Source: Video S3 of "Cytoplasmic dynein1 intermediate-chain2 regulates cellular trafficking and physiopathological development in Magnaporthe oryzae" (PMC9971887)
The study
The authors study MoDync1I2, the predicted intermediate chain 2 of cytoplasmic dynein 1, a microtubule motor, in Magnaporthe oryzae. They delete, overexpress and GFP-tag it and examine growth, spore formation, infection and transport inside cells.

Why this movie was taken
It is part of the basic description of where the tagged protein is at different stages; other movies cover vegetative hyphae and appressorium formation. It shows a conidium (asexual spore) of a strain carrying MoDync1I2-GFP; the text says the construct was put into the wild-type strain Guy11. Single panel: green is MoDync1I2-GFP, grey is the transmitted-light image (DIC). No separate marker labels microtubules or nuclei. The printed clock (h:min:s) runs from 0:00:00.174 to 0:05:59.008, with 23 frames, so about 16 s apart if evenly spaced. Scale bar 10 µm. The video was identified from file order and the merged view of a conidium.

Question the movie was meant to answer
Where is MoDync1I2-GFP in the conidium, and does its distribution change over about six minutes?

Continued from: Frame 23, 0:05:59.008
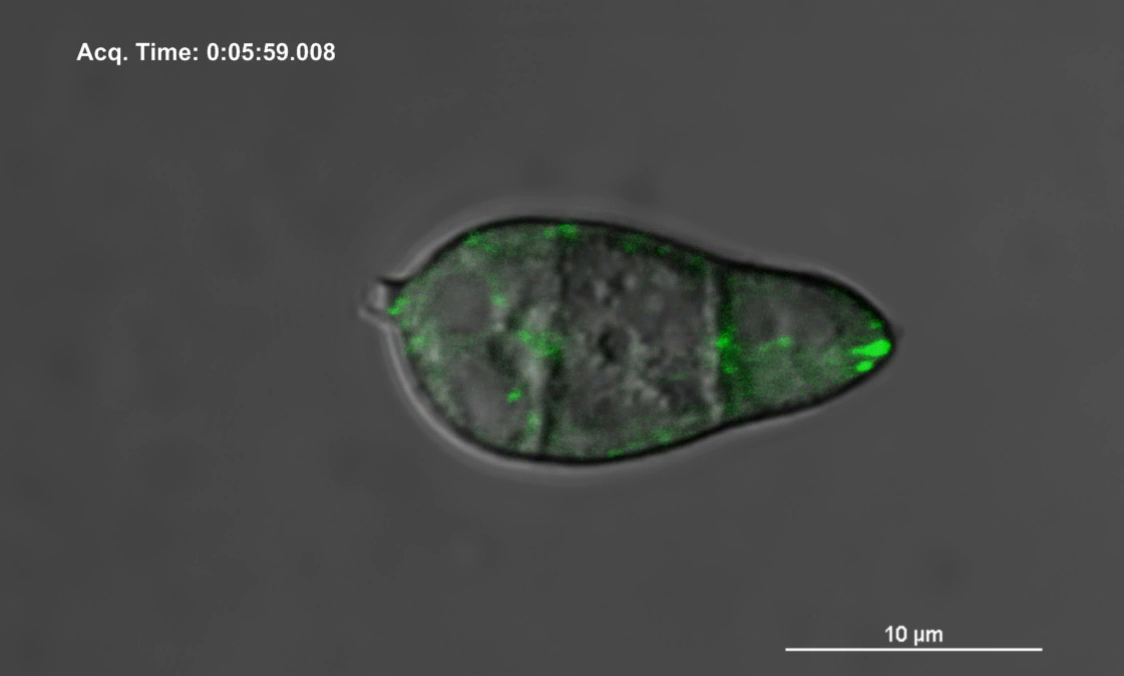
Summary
Cytoplasmic dynein carries cargo toward microtubule minus ends, and in other filamentous fungi it also gathers at plus ends [PMC7649786]. In this three-celled, ungerminated conidium, MoDync1I2 occupies both septal centres at 0:00, with a diffuse pool, streaks and cortical spots. The septal pools recur to the end but fluctuate: the basal one fades near 4:37, then brightens. The apical tip fills by 0:49, forms a crescent around 1:05, then shrinks and refills several times, reaching a bright wedge at 5:59. Lines join septum to distant cortex in the apical cell (2:10, 4:05) and the basal cell (0:00 to 0:33, 1:54, 2:43 to 3:00, 5:26), each lost within tens of seconds, and fainter ones reach the apical septum from inside the middle cell (0:00, 2:10 to 2:27). Most spots at the side walls, septal corners and stub also come and go. A few last longer: one site beside the apical septum holds signal for about 80 s, a basal corner spot for about 50 s, and one spot inside the basal cell for nearly 100 s. Microtubules growing from septal organising sites, with dynein at their ends and carrying cargo, would explain this pattern. The spore's outline does not change, so this traffic precedes visible germination.

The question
The movie answers the question partly. It clearly shows that MoDync1I2-GFP is uneven and dynamic: it concentrates at the septal centres, apical tip, cortical spots and thin streaks, over a diffuse background that is weakest in the middle cell. The frames at 0:00, 1:21, 3:15, 4:37 and 5:59 show recurrent septal and tip sites while other spots change; 2:43 and 5:26 show the basal line best. It does not establish that the lines are microtubules, which end is which, or what is carried. Sampling about every 16 s prevents reliable tracking, and focus may explain some losses. Total signal falls by about a quarter, probably by bleaching, so a slow dimming of the septal pools cannot be read as dynein leaving. One spore cannot show how general this is.

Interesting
1. The septal pools lie mainly on the faces away from the middle cell, although streaks from that cell also reach the apical pool. This could mean that the end cells have stronger septal organising centres; pore-associated protein is an alternative. The asymmetry is moderately certain, its cause is not. Test with tubulin, γ-tubulin and septal-pore markers, plus microtubule depolymerisation.

2. Dynein repeatedly accumulates at the apical tip without outgrowth. The tip might be a cortical site prepared for germination, or simply where converging tracks end in a tapered cell. Another movie of this study shows a conidium with a germ tube at its apical end, which makes the first idea worth testing. Recurrence is fairly certain, a link to germination is speculative. Follow many spores through germination and ask whether tip signal predicts the emergence site, with a plus-end marker alongside.

3. The middle cell has little diffuse MoDync1I2 yet receives spots, streaks and occasional bright interior particles (1:05, 5:26). Storage organelles might exclude protein, or this cell might contain less dynein. The difference is clear in this spore, the reason is uncertain. Compare free cytosolic GFP, lipid and vacuole dyes, and z-stacks across many conidia.

